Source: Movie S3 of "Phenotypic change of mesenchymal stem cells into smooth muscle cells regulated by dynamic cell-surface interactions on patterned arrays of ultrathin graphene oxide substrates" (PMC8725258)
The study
The authors coat amine-modified (APTES) glass with an ultrathin film, about 10 nm thick, of reduced graphene oxide (rGO), then use photolithography and oxygen plasma to cut it into rGO stripes alternating with exposed glass. They culture human tonsil-derived mesenchymal stem cells (MSCs) on these substrates and study adhesion, migration, shape and differentiation.

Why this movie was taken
It is one of the live recordings of seeded MSCs on the patterned substrate. It is a single greyscale transmitted-light view, with no fluorescent marker; the live imaging used an EVOS microscope with an onstage incubator. The alternating darker and lighter vertical bands are the rGO and glass stripes; the frames do not label which is which. The caption gives no details. The paper describes recordings at 40 and 100 µm stripe spacing; this one is probably 40 µm, but that is unsure. No clock or scale bar is printed, and the frame interval is not stated. The only text is a university name and logo.

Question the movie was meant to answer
How do the MSCs behave over time after seeding on a striped rGO/glass surface, in position, shape and movement?

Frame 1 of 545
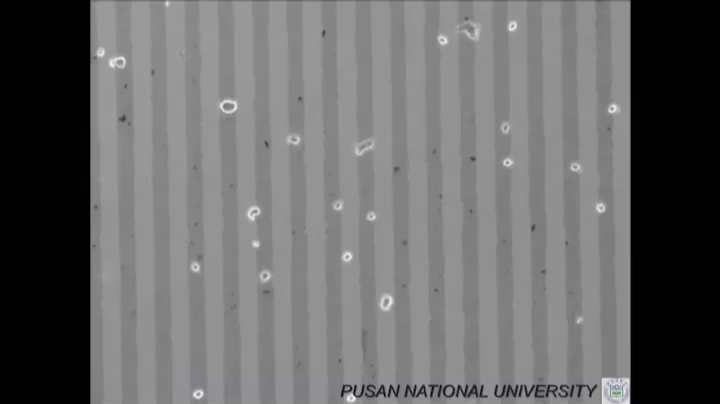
These mesenchymal stem cells have only just begun to attach. About twenty are scattered singly, and most are still rounded, their thick bodies refracting light into bright halos. Rounding is the shape of a cell whose contractile cortex is not yet opposed by firm adhesions. A few are further along: one near the top is flattened, irregular and low in contrast, and one near the centre has lengthened obliquely, so integrin contacts and actin-driven protrusion have probably begun there.

MSCs need anchorage. In other work, they bind proteins adsorbed from the medium, cluster integrins into focal adhesions, and spread by pushing out lamellipodia while actomyosin pulls on those contacts. Here the surface offers two chemistries, rGO and amine-modified glass. The darker bands are probably rGO, since it absorbs light, but the frame does not prove it. The materials may differ in adsorbed protein and adhesion strength, so a protrusion crossing a border could hold better on one side and steer the cell.

For now, rounded cells sit on both band types and at borders, with no clear sorting or common alignment, as expected if settling set their positions. The test is whether spreading and migration bring them onto one material and stretch them along it.

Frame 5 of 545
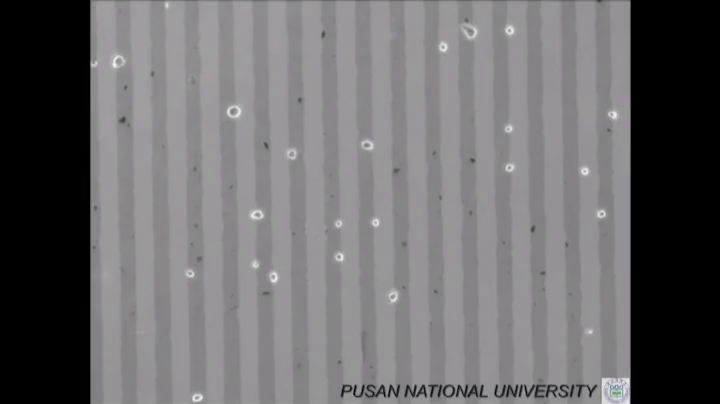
The cells are rounding up rather than spreading, so cortical tension still outweighs adhesion. The oblique cell near the centre shortened into a compact oval, the flattened cell near the top drew in to a bright-edged teardrop, and a hooked cell left of centre closed into an oval. This weakens my earlier reading that spreading had begun in the first two. Their early shapes may instead have been transient protrusions or blebs, or left over from detachment before seeding, with actomyosin then pulling in edges that integrins did not hold. A disturbance such as cooling or handling could also cause this.

Many cells also shifted by up to about two small-cell widths while the stripes stayed nearly still. They moved without visible leading edges, often in the same direction along the stripes, so weakly held cells are probably rolling or drifting in the medium, not crawling. Rounded cells still cross borders, one from a darker onto a lighter band, so there is no sign of material preference yet.

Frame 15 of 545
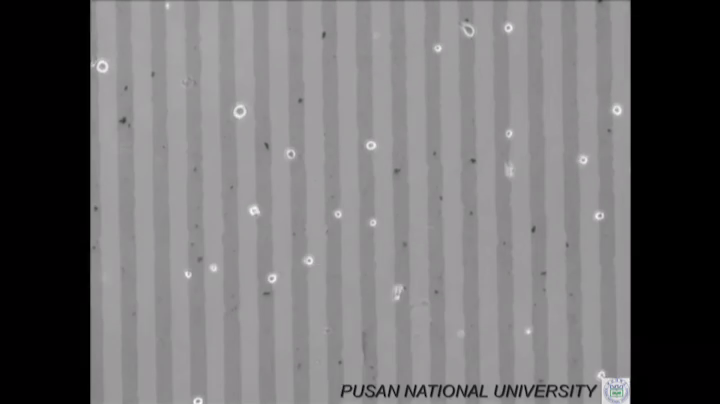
Two stem cells have begun to lose their rounded form, probably because adhesion is starting to overcome cortical tension. One right of centre and one just below centre changed from bright spheres into low-contrast, ragged patches, losing their halos as a flattening cell would. Integrin contacts and actin-driven spreading are the likely cause, though blebbing or lysis could look similar this early; continued spreading would separate them. Both patches lie on darker bands, the first slightly longer along its stripe, but two cells cannot establish a preference.

Elsewhere attachment is still weak. An oval cell near the centre became round, and several compact cells travelled sideways, one crossing several stripe borders without changing shape or showing a leading edge. That supports rolling or drifting over crawling, and shows that motion is not confined along the stripes, as I earlier emphasised. By contrast, the teardrop-shaped cell near the top barely moved on its darker band, so it is probably already tethered there.

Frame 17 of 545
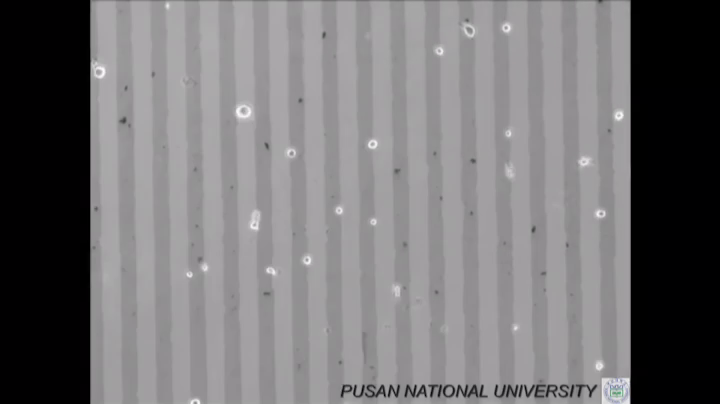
More stem cells are pushing out their edges and gaining a hold, though not steadily. The compact cell left of centre extended along the stripe direction into a low-contrast lobe while its other end stayed thick and bright. It lies mostly on a lighter band, against a border. A rounded cell at the right grew a ragged fringe, also mainly on a lighter band, and one on a darker band below left of centre put out a small bump. Actin-driven protrusion with new integrin contacts is the probable cause, but blebbing remains possible.

Early protrusion therefore occurs on both materials, weakening the earlier hint favouring darker bands. One cell elongated along a border could reflect steering by the edge, or chance.

Of the two earlier ragged cells, the one right of centre held its place, whereas the one below centre narrowed, so its spreading is not secure. Several round cells still shifted without leading edges, one from a lighter band to a darker band's edge, consistent with weak attachment.

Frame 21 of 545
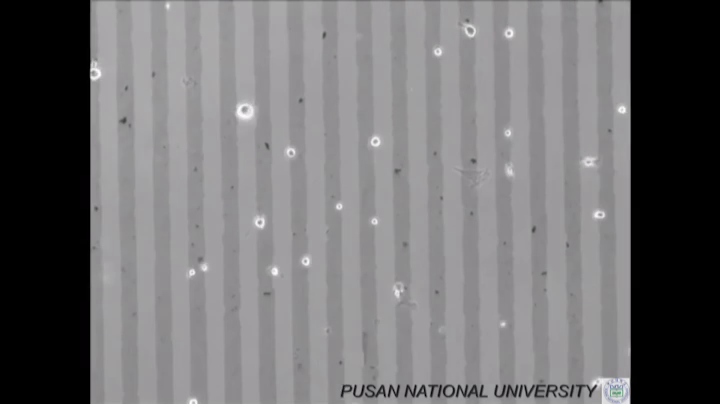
Adhesion is still reversible, with several stem cells pulling their protrusions back in. The cell left of centre lost its long lobe and became a compact, bright sphere at the edge of the neighbouring darker band, so the lobe was probably a bleb or a protrusion whose integrin contacts failed under actomyosin tension. This weakens my suggestion that the border was steering it. The bump on the cell below left of centre also disappeared, and the ragged cell right of centre became more compact.

Other cells are gaining ground. The fringed cell at the right now extends on both sides, across the stripes rather than along them, while the ragged cell below centre has a thin sheet beside it, perhaps its own lamella. A very thin, triangular shape also appeared right of centre, spanning a border. It could be a flattened cell, but it had no visible rounded precursor, and these changes came in one abrupt step, so its origin is unclear. Neither alignment nor material preference is evident.

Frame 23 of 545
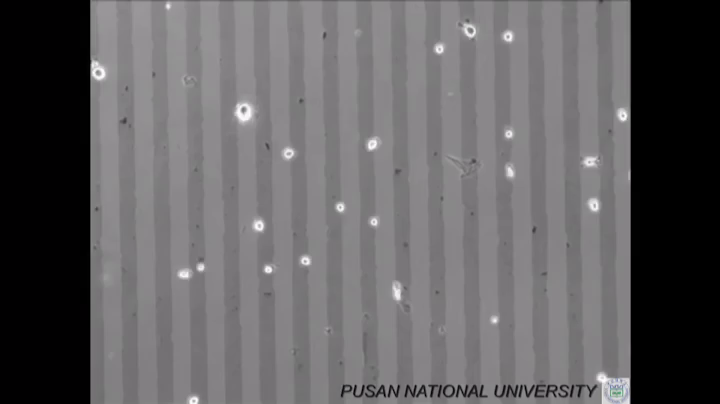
The thin triangular shape right of centre now behaves like a flattened stem cell gripping the surface. Its body shifted until it overlapped a dark speck that stayed put, while a tapered process reached out across a border from the darker to the lighter band. Translocation with a pointed process fits actin-driven protrusion on integrin contacts, and makes my earlier doubt that it was a cell less likely. A change in focus or exposure may explain its stronger contrast, but not its new shape and position.

Elsewhere the grip remains uneven. The fringed cell at the right holds its place with protrusions on both sides, whereas the oval neighbour below it shifted along the stripe and turned its long axis, probably by rolling. The ragged cell below centre lengthened along its stripe as the adjoining sheet narrowed into a lobe. One cell at lower left moved onto a lighter band and elongated across the stripes, so shared alignment is still absent.

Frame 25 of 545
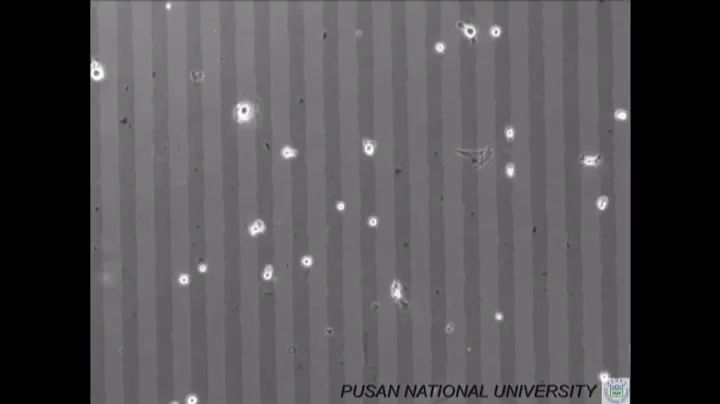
More of the stem cells are starting to protrude, probably as actin polymerisation pushes their edges out and adhesion begins to resist cortical tension. Left of centre, one rounded cell becomes broad and lobed beside a border, while another, just below it on a darker band, lengthens along its stripe. Two cells higher up also grow lobes, one across a border, and the large upper-left cell gains a thin fringe, mostly over a lighter band. Lobes this short-lived could still be blebs. Retraction also continues: the cell at lower left that had lengthened across the stripes is round again.

The flattened triangular cell moves sideways, its broad end advancing over the dark band onto the next lighter one while its tapered process follows behind. That process is therefore probably a trailing tail, not the leading protrusion I suggested. Stripe borders do not stop this crawling cell, and protrusions on both materials still show no clear preference.

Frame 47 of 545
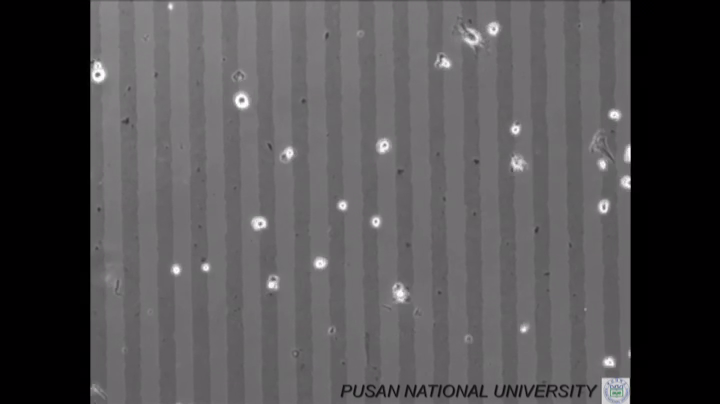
One stem cell is now crawling efficiently while most still hold only weakly. The flattened triangular cell travels sideways over more than three stripe pairs, squeezes past one rounded cell and reaches the fringed cell at the right. A cell that changes shape as it travels, with no matching shift in its neighbours, is probably migrating by actin protrusion and adhesion turnover, and the borders clearly do not confine it. Its broad end led at first, but beyond the rounded cell the broad end lies behind while a long process reaches ahead to the fringed cell, so either end can lead.

The rounded cell it brushed becomes ragged soon after, whereas the fringed cell, after apparent contact, seems to have lost its fringe and rounded up. Contact may have influenced both, but coincidence is equally possible.

The tethered cell near the top pushes out radiating processes, then lengthens obliquely beyond its darker band, the clearest sign of spreading from a tethered cell.

Left of centre, rounded lobes emerge and vanish on several cells, favouring blebs over lamellipodia. The large upper-left cell briefly widens its fringe, then withdraws it and becomes smooth and round, so contractility still wins there.

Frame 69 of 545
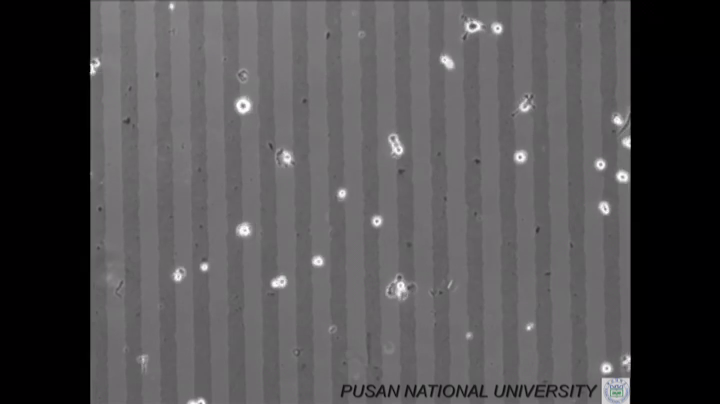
Spreading is advancing in a few stem cells, but each cell gains and loses hold on its own schedule. At upper right, the rounded cell just above the one the crawling cell brushed first throws out short spikes all around, then polarises, with a ruffled end and a thin opposite tail lying obliquely across a lighter band. Going from spikes on all sides to a single axis suggests actin protrusion is concentrating at one end while the tail stays attached.

The ragged cell below it rounds up, and the tethered cell near the top draws its long processes into a compact body with short spikes. My "clearest sign of spreading" was therefore reversible; the spikes may be retraction fibres or new filopodia.

Left of centre, one cell holds its place and builds a persistent ragged fringe, and the cell below centre extends lobes past both edges of its darker band. The central cell becomes a dumbbell, but its second lobe grew from one side, which fits blebbing better than division. The crawling cell is leaving the view. No shared alignment has appeared.

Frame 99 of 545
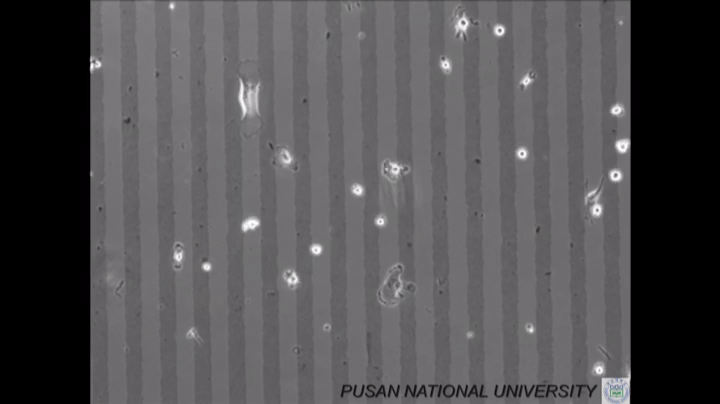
The large upper-left stem cell has finally spread, and it has done so along a stripe. It first pushed a thin fringe out around its rounded body, then flattened within a few frames, extending a fan-shaped sheet at each end while its sides drew into concave arcs near both borders of a lighter band. This probably means that actin-driven lamellipodia formed lasting adhesions at the ends, while actomyosin pulled in the less anchored sides. The once-fringed cell at the right gives the same hint: it re-spread, stretched along its lighter band, collapsed into a ball at its lower end, then spread again beside a rounded neighbour. These are the first clear signs of stripe guidance, but from only two cells, and the band's material remains unlabelled.

The cell below centre also flattened, but into a curved lamella mainly on a lighter band, with one end reaching a darker one. The central dumbbell became a single lobed body, supporting blebbing over division. The polarised upper-right cell lengthened, pulled in its tail and moved forward. The crawling cell left the view at the right.

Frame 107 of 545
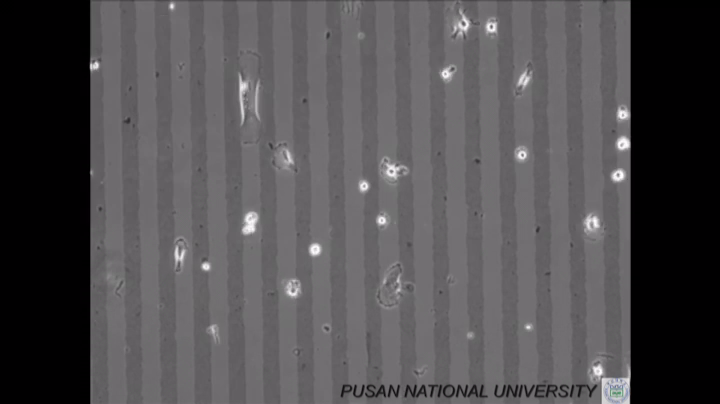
Spreading is now consolidating along the lighter bands, and the upper-left stem cell shows it best. The cell pushed both end sheets further out in opposite directions, with their fronts squared off to about the band's width, while its thick body thinned and bright arcs remained only along the sides. Actin protrusion probably continues where adhesions hold, with actomyosin tension bowing the free sides inward near the borders.

A left-hand cell stretched along its lighter band, and the polarised upper-right cell lengthened into a spindle while turning closer to the stripe direction. The cell just below the upper-left one flattened into a ragged lamella, mainly on a lighter band. Lighter bands, probably glass, cover just over half the surface but now carry about three quarters of the cells' bright edge signal, against two fifths at the start, so they seem to favour spreading. The two-lobed cell left of centre still swings its lobe about, as blebbing would.

The spread right-hand cell abruptly drew in against its rounded neighbour, and the two became one bright body that then grew a fringe. Its hold was still weak, and the pair may now adhere to each other.

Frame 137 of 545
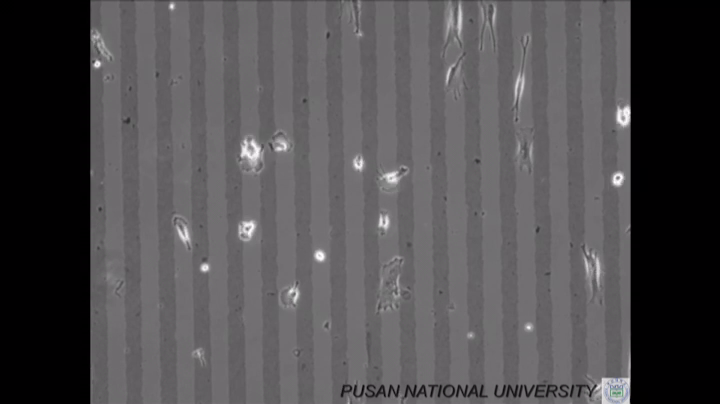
Guidance along the lighter bands is spreading to more stem cells, although individual adhesions still fail. At upper right, the spindle-shaped cell lengthens greatly and turns almost parallel to its lighter band. The round cell below it flattens there with concave sides, and two cells at the top edge draw out into forked, stripe-aligned shapes. One of these is the formerly tethered cell, which left its darker band for the lighter one beside it before stretching. The joined right-hand cells also pull into a ragged, stripe-aligned pair on their lighter band. The cell below centre straightens, with its side near a border. Protrusions are probably being stabilised by integrin adhesions on this material, with actomyosin tension bowing in the sides between them.

The upper-left cell shows the opposite outcome: it narrowed, then collapsed abruptly toward its lower end, so its upper hold probably released first. It re-extended briefly along the same band and contracted again, so I was wrong to call its spreading consolidated. The left-hand cell rounded up too, then regrew obliquely. The case for lighter bands is stronger, but their identity as glass remains a guess.

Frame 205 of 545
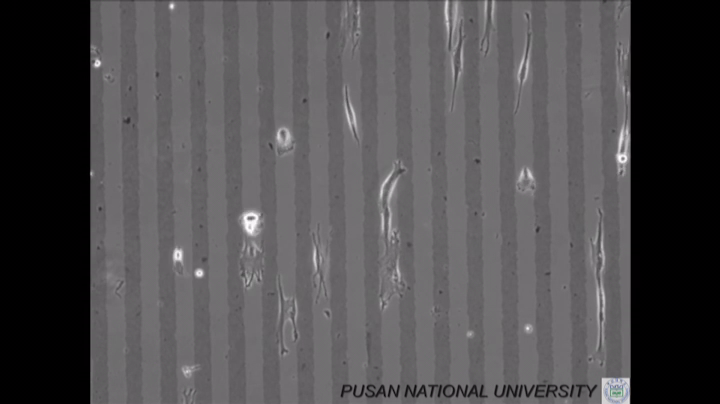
The lighter bands are now acting as adhesive tracks, probably because lamellipodia find lasting integrin contacts there and fail at the borders. The long-blebbing two-lobed cell, which shares a band with the upper-left one, flattens into a nearly rectangular sheet whose sides stop at both edges. A cell left of centre, rounded until now, first grows a similar band-width sheet, then draws out into a thin, branched spindle, so spreading can precede polarisation. Its neighbours become spindle-shaped or forked along their own lighter bands, and the joined right-hand cells draw out into two spindles lying end to end. They were already two cells before joining, so this is not division. On the central lighter band, cells also extend end to end into a column, where cell–cell contact may help align them.

Hold is still reversible. The upper-left cell re-spreads, moves along its band toward its flattened neighbour, then rounds up as they meet; contact inhibition is possible but unproven. At upper right, the cell below the long spindle stretches and then abruptly shortens toward its lower end, probably after its upper adhesions released. The preference for lighter bands is now strong, though their material is still unproven.

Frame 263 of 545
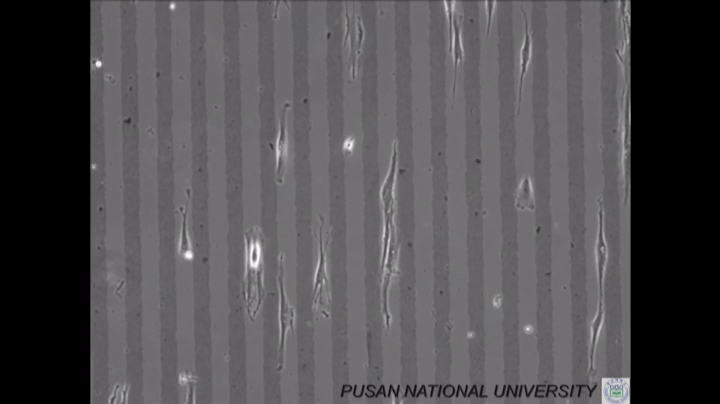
The stem cells are now turning spreading into polarity along the lighter bands. The cell above the upper-left pair stayed compact with a small lamella, then quickly drew out into a spindle. The forked cell left of centre lost its side limb and became a long spindle, while the central pair narrowed and straightened, probably as actomyosin withdrew side protrusions and adhesions held at the ends.

The upper-left cell rounded completely, shifted toward its flattened neighbour, then lengthened over or beside it without visible daughters. Loss of adhesion followed by re-spreading fits better than division, and their overlap weakens my contact-inhibition suggestion. The neighbour first contracted, then extended processes along both band edges.

A spindle above the central column collapsed abruptly toward its lower end and sent out only short processes, so alignment does not secure adhesion. Farther left, a small round body came to rest against a compact cell, which then lengthened along its band; contact need not have caused this.

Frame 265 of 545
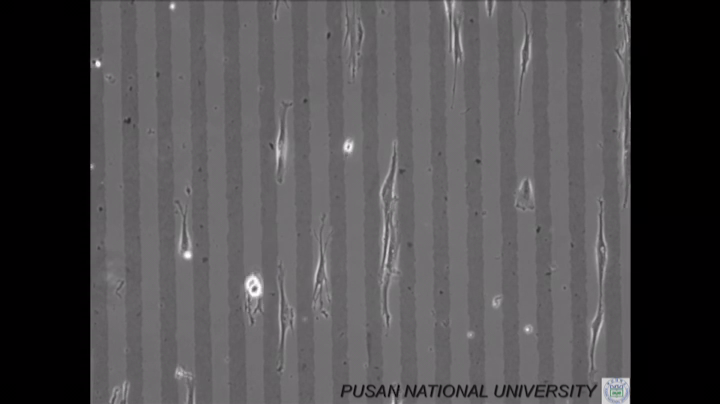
The upper-left pair has lost its upper hold, probably because actomyosin tension overcame the integrin adhesions there. In a single abrupt step, the flattened neighbour's upper processes vanished and the bright cell over or beside it moved down the lighter band, while ragged lower processes stayed attached. Recoil toward the still-anchored end, without leaving the band, fits adhesion failure better than crawling. The bright cell probably moved with its neighbour because the two were mechanically linked.

The bright body now has two touching rings. These could be the two stem cells rounded together, one lobed cell, or two daughters after cytokinesis. My preference for re-spreading over division is therefore less secure; two bodies separating and spreading would distinguish these.

Elsewhere alignment is nearly unchanged. The cell above the pair widens its upper tip into a small fan, probably a lamellipodium, and the spindle beside the pair pulls its upper tip in slightly, so the collapse was local.

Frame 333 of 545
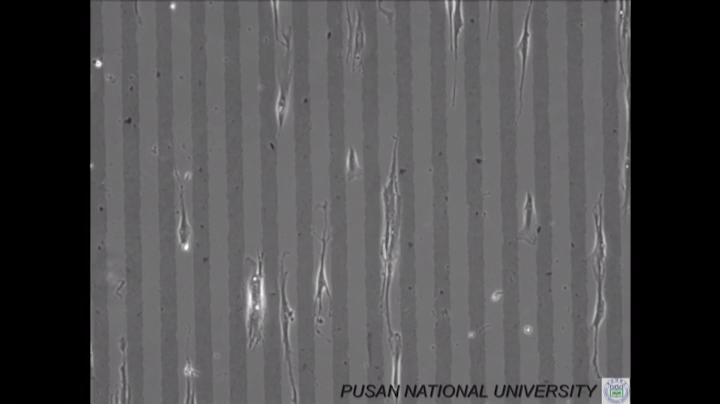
The stem cells are now crawling along the lighter bands, with protrusion at one end and release at the other. The cell above the upper-left pair let go of its lower end early and recoiled into a bright, compact body. It then kept a band-wide fan at its upper end, and its body settled further up the same band. This supports my reading of that fan as a lamellipodium, its adhesions probably resisting actomyosin pull while the rear detached. The small right-hand cell advances the opposite way, broad end first with a tapered rear, so bands seem to set the axis of movement but not its direction.

The collapsed pair regrew upper processes, lost them and slipped abruptly about a third of a stripe pair further down, then regrew them and lengthened. Repeated failure on the same side suggests its upper adhesions are the weaker ones. No two bodies separated, so division loses support. The round cell between the pair and the central column slowly elongated, then flattened with a fan at its lower end. A cell from below also reached that column's lower end, extending the end-to-end chain.

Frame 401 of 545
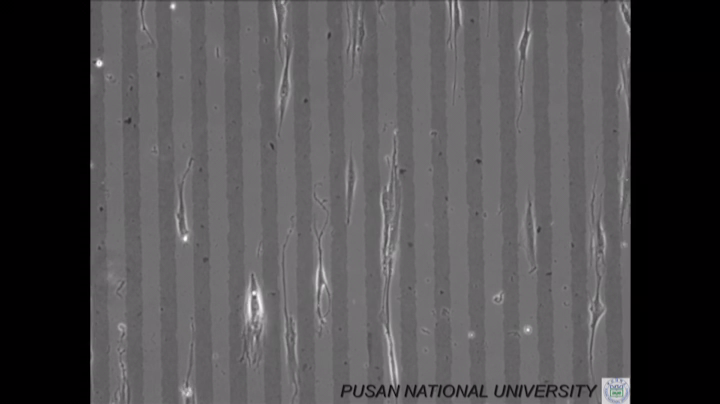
The stem cells are converting broad protrusions into long, bipolar spindles, probably as side protrusions fail at the stripe borders and actomyosin draws in the flanks while adhesions hold at the tips. The cell between the pair and the central column shows this best: its lower fan first swings to one side, then narrows into a tapered process that keeps lengthening down its lighter band. The small right-hand cell likewise loses its broad lower front, stretches and shifts further down.

The upper-left pair's upper hold fails again. Its upper processes persist, then vanish abruptly, leaving a small remnant on the band, while the bright body shortens toward its ragged lower processes and then points a new tip upward. This repeats the earlier collapse, so its upper adhesions are probably persistently weak; still no daughters separate.

The spindle beside it steadily extends a thin process upward while its body later slides down, so protrusion and body movement need not share a direction. The central column barely changes, suggesting a stable hold.

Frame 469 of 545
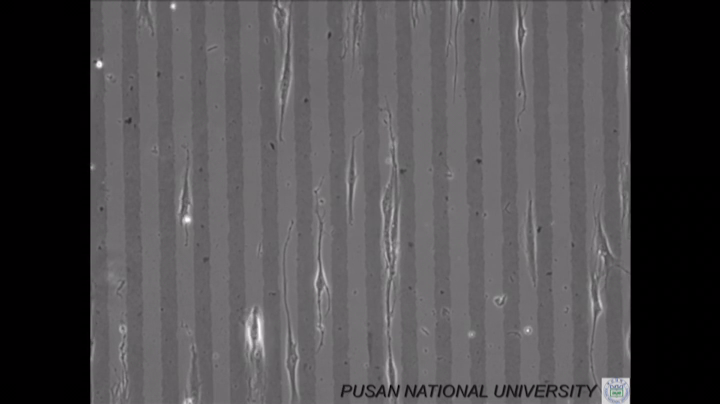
The stem cells keep moving their bodies along the lighter bands while long processes hold at the ends, probably because actomyosin pulls the body forward as adhesions turn over. The bright pair shows the slow version: its upper tip withdrew early, then the compact body crept down its band behind ragged lower processes. My "repeated collapse" is thus better read as partly rear release during migration; still no daughters separate. In the spindle beside it, the upper tip barely moved as the body slid further down, stretching the process between them.

The left-hand cell goes the other way. It first drew in its upper end, then regrew upward while its lower bead rose about half a stripe pair along the band, and a thin process stayed out behind the bead. The bead is probably carried at the rear, and direction again differs between neighbours. The forked spindle beside the central column narrowed its upper loop and lengthened at its lower tip.

At the far right, a cell sent a thin process obliquely across a darker band late on. Borders therefore discourage crossing rather than forbid it, though whether this process will hold is unknown.

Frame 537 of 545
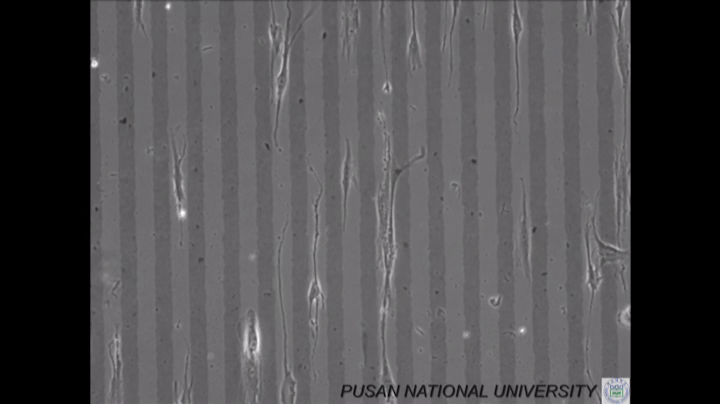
The stem cells now bridge darker bands more often, probably because long processes can probe across poorly adhesive ground and anchor on the next lighter band. In other work, endothelial cells span gaps between fibronectin stripes and form adhesions on the stripes (PMC7511357). The far-right cell's oblique process held and widened into a broad, concave-sided bridge, the shape expected when actomyosin pulls between firm anchors. Later, the central column sent a branch across a darker band, its tip reaching the neighbouring lighter one. The branch first reached a fixed dark speck on the darker band and bends there, so the speck may have served as a foothold. The spindle near the upper left, or a cell overlapping it, similarly extended an oblique process. Crowding or secreted matrix might favour crossing, but neither is shown.

About four fifths of the cells' bright edge signal still lies on lighter bands, as before, so only thin processes have escaped guidance. The spindle beside the bright pair slid further down while its upper tip barely moved, and the forked spindle's upper fork resolved into one longer process as its body shifted down. A process from above nears the column's upper end. The bright pair repeatedly extended and withdrew a thin upper sheet without separating, so its upper adhesion remains weak.

